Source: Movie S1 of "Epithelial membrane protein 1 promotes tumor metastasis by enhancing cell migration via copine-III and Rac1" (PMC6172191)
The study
The authors work with human prostate cancer LNCaP cells and test what the four-transmembrane cell surface protein EMP1 does to tumour cell behaviour. They made LNCaP clones stably transfected with FLAG-tagged EMP1 and chose two to compare: #2, which expresses it only faintly, and #17, which expresses it at a high level.

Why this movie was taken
It is the low-expression (#2) half of a pair of collective cell migration assays; a companion movie shows clone #17 under the same procedure. A confluent cell layer was kept overnight in serum-free medium and scratched with a needle. The medium was then changed to DMEM with 10% fetal bovine serum and time-lapse light microscopy was run for 12 h. Single panel, greyscale transmitted light, no fluorescent marker. 181 frames, so about 4 min apart if evenly spaced over 12 h (interval not stated). No clock or scale bar is visible in the first and last frames.

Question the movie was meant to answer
How do the cells at the edge of the scratched layer behave over 12 h, and does the position of the cell front change?

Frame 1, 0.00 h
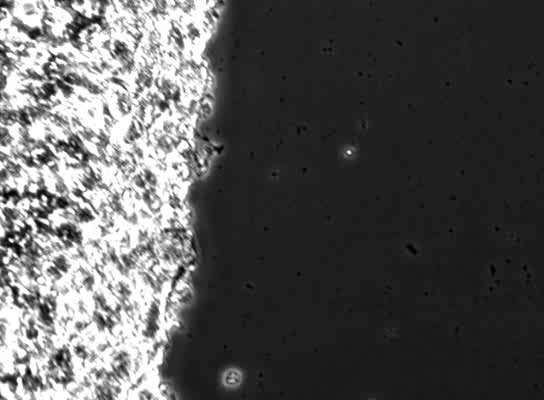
These LNCaP cells, a human prostate cancer line derived from a lymph node metastasis, form a crowded sheet whose margin has just been created by a needle scratch. The sheet is so dense and refractile that single outlines are hard to follow, which probably means tall, tightly packed or partly overlapping cells. LNCaP cells are known to hold together through E-cadherin junctions and to grip their substrate rather weakly.

In many epithelial sheets, a scratch frees edge cells from neighbours on one side; Rac-driven actin assembly then pushes out lamellipodia, new integrin adhesions give traction, and junctions pull the followers along. Serum, restored here after overnight starvation, supplies growth factors and lipids that favour this motility, and over 12 h could also restart some proliferation. Clone #2 carries only faint FLAG-EMP1, so it provides the low-EMP1 reference for how far the front moves.

At the start, the border is ragged, as expected from mechanical tearing, with a small tag of material projecting at mid-edge. No broad, flat lamellipodia are evident, so the edge cells do not yet look polarised toward the gap. The cleared substrate holds only specks and a couple of isolated round bodies, probably dislodged cells, leaving the front unobstructed.

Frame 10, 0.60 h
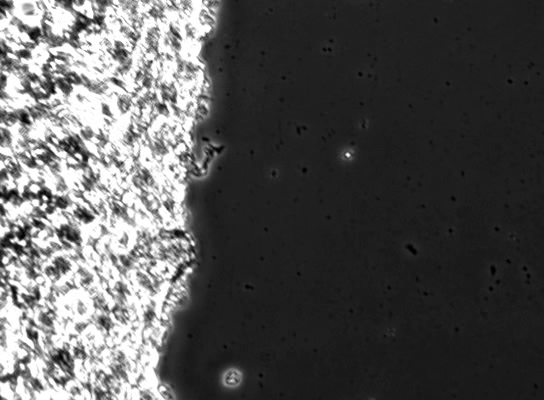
The sheet recoils instead of advancing, and this is a prompt response to wounding: within 0.60 h most of the margin draws back by an average of about a seventh of the width of the isolated round body. Edge-zone cells of the upper and middle sheet shift back with it, so this is not only a change of outline. The lower bulge barely moves, and specks on the bare substrate stay in place, which argues against stage drift. The mid-edge tag also keeps its outer position while the cells behind it withdraw, so it now stands out as a thin, partly separated strand, probably a process or remnant still stuck to the dish.

Such a retreat fits a cohesive layer shortening after losing the neighbours that held it under tension; in other epithelial sheets, removing neighbours without mechanical damage is enough to make the border retract over several cell diameters (PMC3167843). Actomyosin contraction probably drives it, perhaps boosted by serum lipids such as LPA, which activate RhoA in many cells, and weak substrate grip would offer little resistance. Rounding of damaged edge cells could look similar.

The lower bulge of edge cells reshapes locally without spreading. No flat lamellipodia are resolved, so outward traction has not yet overcome cohesion and contractility; 36 minutes may simply be too early.

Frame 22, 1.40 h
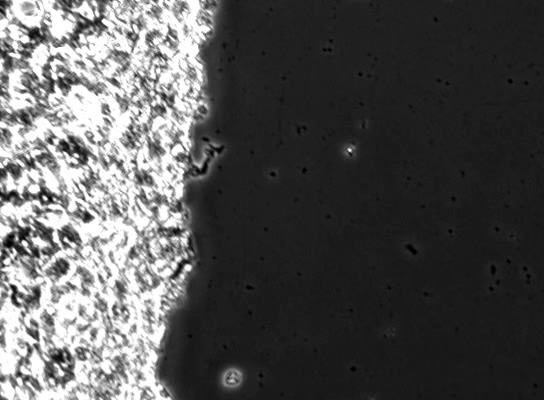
The sheet is still recoiling at 1.40 h, though more slowly than in the first half hour. The margin has lost nearly as much ground again over this longer interval, with further withdrawal along the upper edge, beside the lower bulge and below it; only the stretch under the stranded tag is almost unchanged. Slowing retreat is expected if the layer releases most of its tension soon after wounding and contractility then approaches a balance with substrate grip. The tag's outer arms stay put while its lower arm darkens and thickens, so it remains anchored to the dish and probably still connects to the sheet.

The cells are not inert, however. Texture within the sheet keeps rearranging, and a ring-like refractile profile behind the lower bulge gradually fades, perhaps a rounded cell flattening or settling among its neighbours. A small rounded, thin veil appears at the edge between the tag and the bulge by 1.40 h, possibly a first local protrusion or bleb. No broad lamellipodia are resolved elsewhere, although halo could hide very thin ones. The isolated round body near the lower edge remains unspread, so it is either non-viable or poorly attached.

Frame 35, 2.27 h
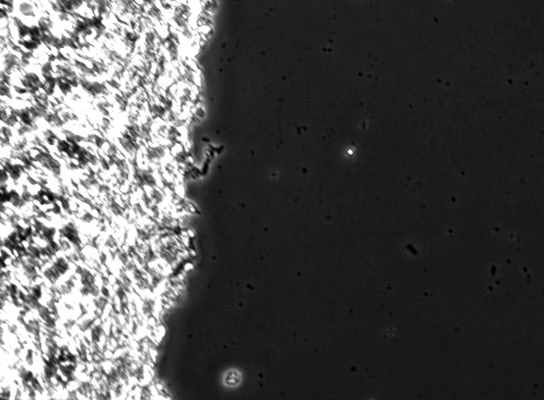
The sheet makes no net advance at 2.27 h, but one stretch of edge now shows its first clear outward activity. Below the stranded tag, the small thin veil of edge membrane sharpens into a pointed, dark-tipped projection by about 1.7 h, which lengthens slightly and persists. It probably reflects actin-driven extension by one or two cells. A cell squeezed outward by crowded neighbours, or a loosened fragment, could look similar. It is narrow and carries no visible followers, so it does not yet amount to a leader cell pulling the sheet.

Further withdrawal is small elsewhere, which supports the idea that the early recoil is largely spent. Small rounded, refractile bumps along the upper and lower margin suggest that many edge cells remain rounded rather than flattened onto the substrate. Behind them, the texture keeps shifting over short distances without a consistent drift toward the gap, so cells probably jostle locally while junctions and weak traction keep the layer in place.

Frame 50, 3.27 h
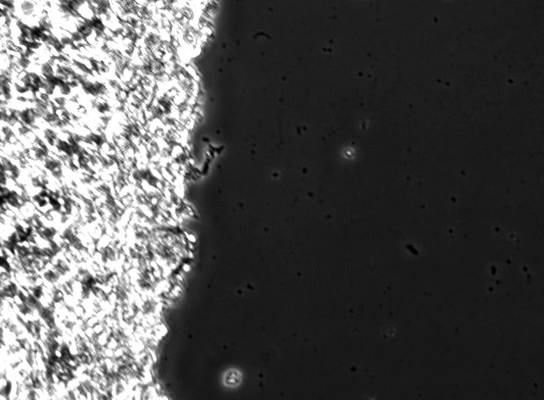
The sheet still makes no net advance, and the edge cells have not built on their first outward activity. The small point below the stranded tag persists for the hour but does not lengthen, broaden or draw followers behind it. This weakens the idea of an emerging leader cell. Either its actin-driven extension stalled without adhesions firm enough to hold traction, or it was a passively displaced cell or fragment all along.

Elsewhere, edge cells change shape in place. Along the lower bulge, the dark outer rim fades while small refractile beads remain at the margin, and a patch of the upper edge becomes more strongly refractile, probably as cells there round up or pile together. Contraction, blebbing or early mitotic rounding could each look like this, and none can be separated here. Behind the edge, texture changes locally with no shared drift toward the gap, so more than three hours of serum has not yet produced visible collective polarity in this low-EMP1 clone.

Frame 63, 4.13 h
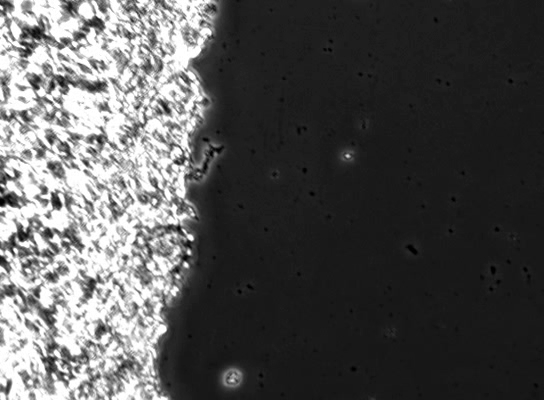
The sheet still holds its front, but edge cells between the upper notch and the stranded tag now bulge slightly outward. A small dark-tipped bump forms there from about 3.7 h and persists, while the specks ahead stay fixed. The gain is only a fraction of the tag's length, so it is local reshaping rather than collective advance. Actin-driven protrusion by one or two cells is probable, though neighbours pushing from behind or a rounded cell tipping over the edge could look the same.

The earlier point below the tag neither grows nor retracts, which again suggests that whatever extends here does not recruit followers. In the lower bulge, a rounded patch behind the beaded rim becomes better outlined by a dark arc, perhaps a small cluster of cells settling together. Deeper cells keep changing shape in place without shared movement toward the gap. After 4 h, cohesion and weak traction probably still outweigh the serum stimulus.

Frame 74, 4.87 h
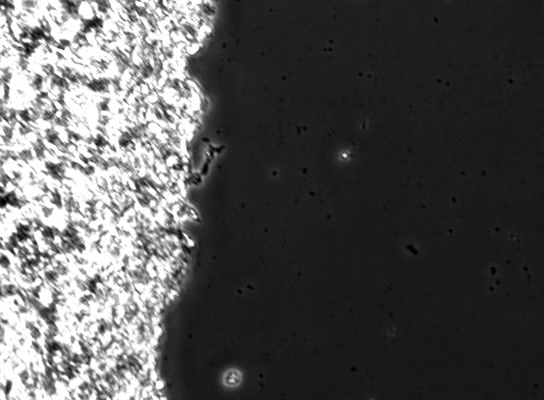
The low-EMP1 sheet makes no net advance at 4.87 h, and its main change is a further loss of ground at the upper notch. There the margin sinks back by about a fifth of the width of the isolated round body, while a rounded refractile cell just above stays out and comes to overhang the recess. Cells in the notch probably contract or lose grip while their better-anchored neighbour does not. Averaged along the margin, the front is now roughly a third of that body's width behind its start.

Between the notch and the stranded tag, the small bump persists with a rounder outline but gains almost no ground. The point below the tag stays narrow, with no followers. Neither site behaves like a leader-cell front, probably because protrusions here do not mature into adhesions strong enough to pull on junction-linked neighbours. Just behind the tag, a rounded cell becomes brightly refractile from about 4.7 h; mitotic rounding, loss of grip or death are all possible.

In the lower bulge, the beaded rim smooths and the dark arc behind it fades, mostly late in the interval, perhaps as rounded edge cells settle back among their neighbours. Deeper cells change texture over short distances, while most larger patches keep their positions.

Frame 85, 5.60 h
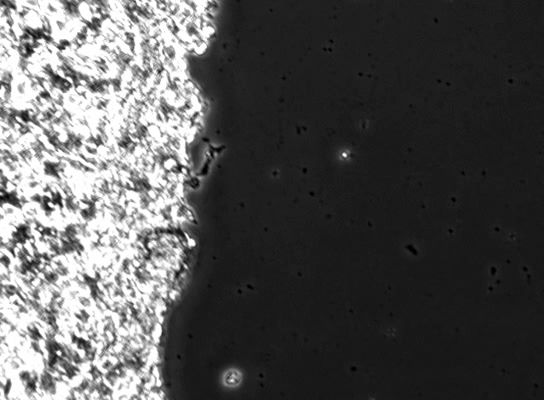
The low-EMP1 sheet is still behind its starting line at 5.60 h, but cells in its lowest stretch now begin to shift together toward the gap. The patch behind the margin there moves out by roughly a tenth to a seventh of the width of the isolated round body, while cells deeper in the middle and upper sheet stay in place. The margin beside it barely follows, so the cells are probably packing against the edge, driven by local traction or by relief of crowding.

In the lower bulge, a dark arc re-forms from about 5.2 h around a rounded patch of cells, with a refractile bead at its outer end. Its return revises my last note: the patch was probably masked rather than dispersed. Cells there may be contracting together or riding over one another.

Between the upper notch and the stranded tag, the small bump becomes less distinct and blends into the margin, so that extension was probably not stabilised by firm adhesion. The point below the tag persists without followers. The lower end of the tag rounds into a ring-like body and separates from its dark arm, perhaps a thin process breaking or beading. The rounded cell behind the tag stays bright, with no division visible.

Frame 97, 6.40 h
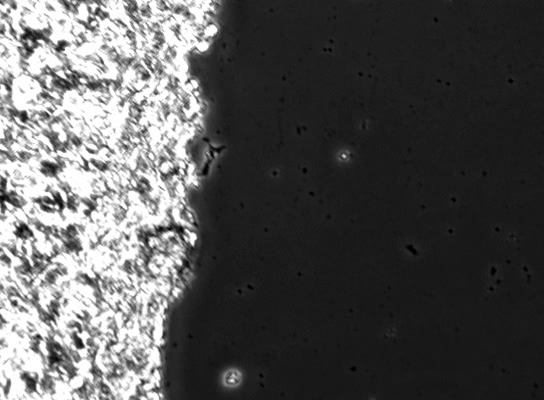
The low-EMP1 sheet remains behind its starting line at 6.40 h, but its front has begun to creep back outward. The gain since 5.60 h is only a few hundredths of the round body's width on average. Edge-zone cells of the upper margin and lower bulge now move out with it, and the cells of the lowest stretch continue their shared outward shift until about now. This fits slow traction or relief of crowding replacing recoil, although the movement is far too small to be collective closure.

Edge cells just below the stranded tag close a small part of the space behind it. The ring-like body at the tag's lower end collapses between about 5.9 and 6.1 h, and the refractile margin then occupies its place while the tag itself stays fixed. Edge cells probably bulged over or took up this fragment; it could also have detached. No lamellipodium is resolved.

The point below the tag becomes blunter and blends into the margin, further weakening the leader-cell idea. The conspicuous rounded cell behind the tag loses its smooth outline from about 5.9 h without visible division, so it may have flattened or been covered by neighbours. In the lower bulge, the dark arc persists and thickens, suggesting a boundary between cell groups.

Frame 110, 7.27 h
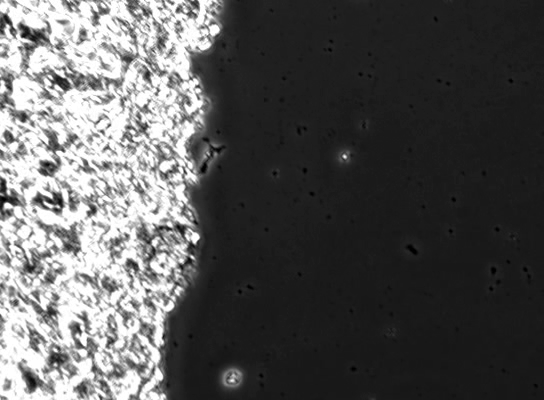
The low-EMP1 front keeps creeping outward at 7.27 h and has regained roughly two-fifths to half of the ground it lost by about 4.8 h, although it is still behind its start. The gain comes mostly from the upper edge and the lower bulge, where rounded, refractile cells swell outward at the margin. Neighbours close behind the bulge and the upper edge move with them, so the recovery involves a shallow zone of cells. No long process is extended, so gentle traction, swelling of rounded cells or pressure from behind could each contribute.

On the lower flank of the bulge, a flat, faintly ribbed veil reaches past the refractile rim, clearest near 6.9 h. It may be a thin lamella, or a lower cell layer seen outside the bright halo. The rounded cell behind the stranded tag becomes distinct again from about 6.5 to 6.7 h and then stays so. This revises my last note: if it is the same cell, it was probably masked by neighbours. Its persistence without division makes ordinary mitotic rounding less likely, leaving poor grip, extrusion or death as possibilities.

The dark arc in the bulge lasts until about 7.1 h, then its inner part breaks up, so the boundary it marks is changeable. Edge cells remain against the tag's lower end but do not push beyond it.

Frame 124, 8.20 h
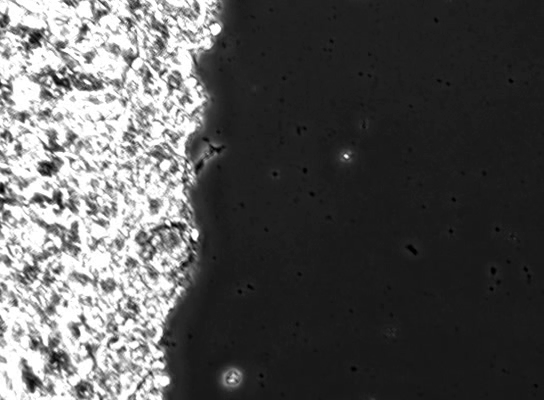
The low-EMP1 sheet remains slightly behind its starting line at 8.20 h, and its edge cells now appear to pull inward on what they touch. The stranded tag keeps its outer arms fixed while its lower end swings slightly toward the sheet, mostly after 7.87 h, and the margin beside it loses a little ground. If the tag is attached to the edge cells, actomyosin contraction is probably hauling on it; its own shrinkage or partial detachment could look similar. This revises the idea of a lasting gain there: contact with the tag has not become a foothold for advance.

The upper notch meanwhile fills a little, and a thin dark strip lines its inner side from about 7.7 h, probably flat cell margin on the substrate. On the lowest stretch, short dark points appear at the margin by about 8.1 h, perhaps the first thin processes there.

At the base of the lower bulge, a rounded refractile bead disappears between 7.87 and 8.07 h; the cell or bleb probably settled back, detached or collapsed. Above it, the dark arc redevelops around the rounded patch, so that boundary is recurrent. Most cells keep changing shape and height without moving far, and the shared outward shift of the lowest stretch has stopped.

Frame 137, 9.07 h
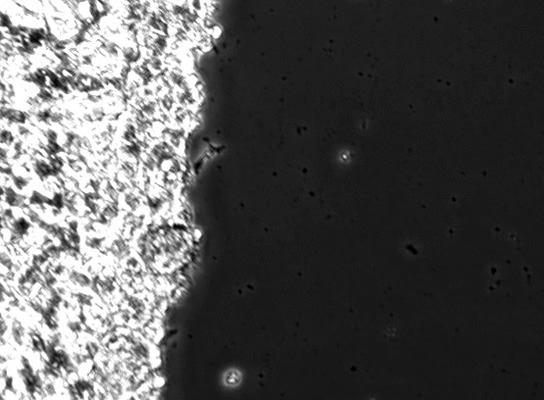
The low-EMP1 edge cells now put out thin processes, although the front as a whole makes no gain by 9.07 h. At the upper corner of the notch, a dark rod emerges between the rounded marginal cells from about 8.8 h and lengthens steadily over substrate that was bare before. Actin-driven protrusion by one edge cell is the likeliest cause. The notch beside it fills slightly behind a bright, concave edge, as expected where a cell margin is stretched between two anchored points.

On the lowest stretch, a similar dark process appears by about 8.2 h, nearly disappears near 8.7 h, and extends again to its greatest length at 9.07 h. Repeated extension and withdrawal suggest protrusions that do not form lasting adhesions. Nearby, a rounded marginal cell shifts inward, and edge cells between the notch and the stranded tag also draw back slightly while fixed specks argue against drift. Contraction against weak substrate grip probably drives these losses.

The refractile bead on the lower bulge edges outward, and beside it the dark arc condenses into a short bar, probably as cells overlap differently. Deeper in the sheet, a rounded refractile cell loses its brightness after 8.2 h, probably settling or being covered, with no division seen. The one behind the tag stays round, again unlike ordinary mitosis.

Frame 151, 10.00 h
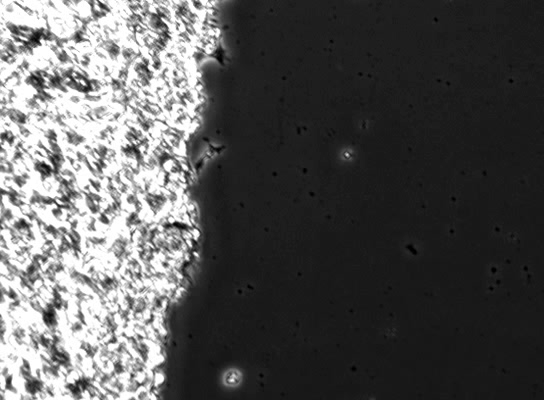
A low-EMP1 edge cell at the upper notch spreads a process onto the bare substrate by 10.00 h, the clearest protrusion in the movie so far. The dark rod seen at 9.07 h keeps lengthening and widens, then opens into a spiky fan between about 9.8 and 10.0 h. Its steady growth from the margin favours active, actin-driven extension over debris being uncovered. The bright, concave margin beside it persists, consistent with an edge under tension between adhesions. Rounded marginal cells above the fan shrink or dim at the same time, so they may be flattening as they spread, and the margin here moves out. Averaged over its length, the front has now regained more than half of the ground it lost, mostly at this site.

On the lowest stretch, the dark process seen at 9.07 h is gone by 9.20 h without the margin covering it, so it probably retracted; detachment remains possible. The two outcomes suggest that success depends on whether a process anchors.

The short dark bar in the lower bulge persists while the adjacent bead dims by the end. The rounded cell behind the tag remains, blending partly with its neighbours late in the interval, with no division seen. Deeper cells rearrange locally, without a further shared shift toward the gap.

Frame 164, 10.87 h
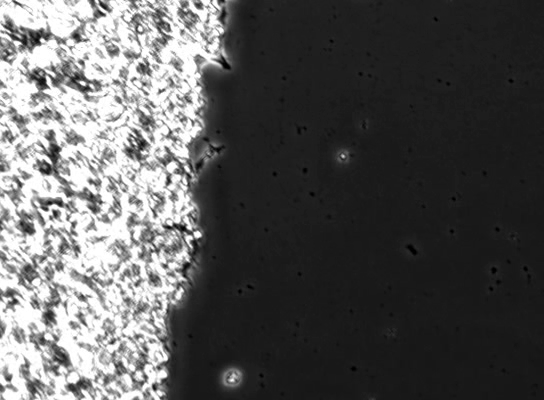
The low-EMP1 cells of the upper margin advance by 10.87 h and now stand ahead of their starting line there. Around the notch and above it, the edge lies about a quarter to two-fifths of the round body's width beyond its position at 0 h, although the stretch between notch and tag still lags. The dark fan narrows from about 10.4 h into a smoother, anchored wedge, and the refractile margin beside it edges outward. An edge-cell process that anchors, contracts and draws cell bodies toward it is the likeliest reading, although a remnant being tugged and overlapped cannot be excluded. The bright, concave lip between the wedge and the sheet fits a margin under tension.

A second dark process forms along the uppermost edge from about 10.4 to 10.6 h, so protrusion is no longer limited to one site. No broad lamellipodium is seen, and only the nearest cells follow.

In the lower bulge, the marginal bead regains its brightness by about 10.7 h while the dark bar becomes broken, so cells there probably keep changing height and overlap. A dark streak beside a ring-like profile becomes clearer deeper in the sheet from about 10.4 h and persists, while larger patches stay put.

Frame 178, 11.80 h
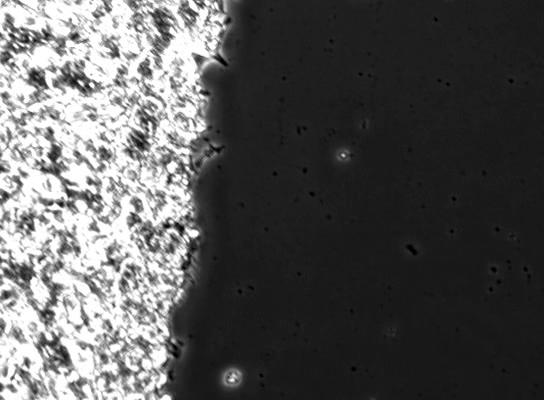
The low-EMP1 front, averaged over its length, is back near its starting line at 11.80 h, and its edge cells are putting out thin processes at several new sites. On the lowest stretch, a dark, spiky body appears at the margin from about 11.5 to 11.7 h and enlarges, with a smaller one beside it. Short dark points also emerge just above the stranded tag from about 11.3 h and below the upper notch by the end. The neighbouring margin does not draw back to expose them, so actin-driven extension is probable.

At the upper notch, the dark wedge thins to a narrow streak but stays anchored, while the concave bright lip and the small dark triangle behind it, both present for more than an hour, persist. The margin there slips back slightly, yet remains ahead of its start, so most of the gain is held.

Deeper in the sheet, a rounded profile brightens and enlarges from about 11.33 h, suggesting rounding or doming, without visible division. Overall, 12 h of serum has brought these cells from recoil to scattered protrusion and slow recovery, but not to broad collective advance, probably because few processes mature into strong adhesions. EMP1's contribution can only be judged against clone #17.

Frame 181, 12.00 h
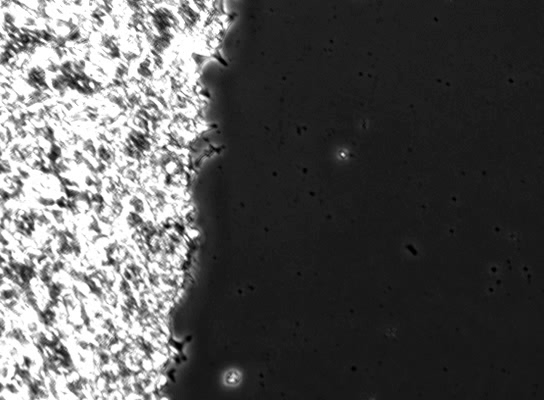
The low-EMP1 sheet finishes its 12 h with its average front back at the starting line, and edge cells extend thin processes more vigorously in the last minutes. On the lowest stretch, the dark, spiky body grows in steps between 11.80 and 12.00 h into a thicker, branched form, and one arm reaches a small dark spot that had lain apart on bare substrate. The refractile margin beside it does not draw back, so this favours active extension over material uncovered by contraction. Actin-driven protrusion anchoring at its tips is a likely mechanism, though merging fragments could look similar.

The dark points just above the stranded tag, below the notch and at the uppermost edge lengthen or thicken too. Fixed specks do not sharpen in step, so a focus change is an unlikely cause. The uppermost margin moves out slightly further, with concave edges between neighbouring points, as expected of cell borders stretched between adhesions. The wedge at the notch and the deeper cells barely change.

No broad lamellipodium forms and few followers move, so these are scattered, late attempts that have only begun to shift the front. They end the movie while still growing, so the sheet has not reached a steady state.

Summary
These LNCaP cells form a dense, refractile sheet in which junctional cohesion and actomyosin contraction probably outweigh traction on the substrate at first. After the scratch at 0 h, the free edge recoiled along most of its length. About three-quarters of the loss came by 1.4 h, and slower local retreat, chiefly at the upper notch and low on the margin, continued until about 4.8 h. The front then lay about a third of the width of the isolated round body behind its start. From about 5 h it crept back outward, reaching its starting line on average by 12 h. Edge-zone cells of the upper sheet shifted back and then out again, and a patch behind the lowest margin moved outward together, mainly from about 4 to 6.4 h, while most deeper cells stayed in place. Thin, dark processes grew from the edge: one at the upper notch from about 8.8 h, others on the lowest stretch transiently near 9 h and strongly after 11.5 h. By 12 h the upper margin stood ahead of its start, while the stretch between notch and tag and the flank below the lower bulge still lagged.

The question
The low-EMP1 edge cells recoil, recover slowly and extend scattered processes, but do not migrate as a broad collective; the front changes position and ends, on average, where it began. The 0, 1.40 and 4.87 h frames show the retreat, and the 7.27, 10.87 and 12.00 h frames the recovery, with fixed specks on bare substrate as the reference. The movie answers the question clearly for net position in this field. It answers edge behaviour only partly, because strong refractility hides single cells and very thin lamellipodia. In the companion movie of clone #17, the front advances by more than twice the round body's width, if magnification is the same, with many similar dark, branched processes. One field per clone cannot show that EMP1 alone causes this difference.

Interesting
First, zero net movement hides a recoil followed by a recovery that begins near 5 h. Stored contractile tension could explain the recoil (moderately sure; damaged cells rounding up could contribute), as in other epithelial sheets, which retract when neighbours are removed without mechanical damage (PMC3167843). Blocking ROCK or myosin II should reduce the recoil, and laser cuts could measure tension.

Second, the dark, spiky bodies that grow from the margin from about 8.8 h are probably adherent cell processes, separated by concave edges under tension (fairly sure; they grow over bare substrate and resemble those of clone #17). One withdrew while another anchored and the nearby margin advanced, so adhesion may be the limiting step in this clone. They could mark a delayed response rather than an inability to migrate. Imaging to 36 h with labelled actin and paxillin would test this.

Third, cells behind the lowest margin moved outward while the margin beside them hardly did, and a dark arc in the lower bulge repeatedly faded and returned. Cells may be piling up or sliding over one another behind a poorly adherent edge (low to moderate confidence; height changes and focus may contribute). Confocal stacks of sparsely labelled cells, with E-cadherin imaging, could test this.

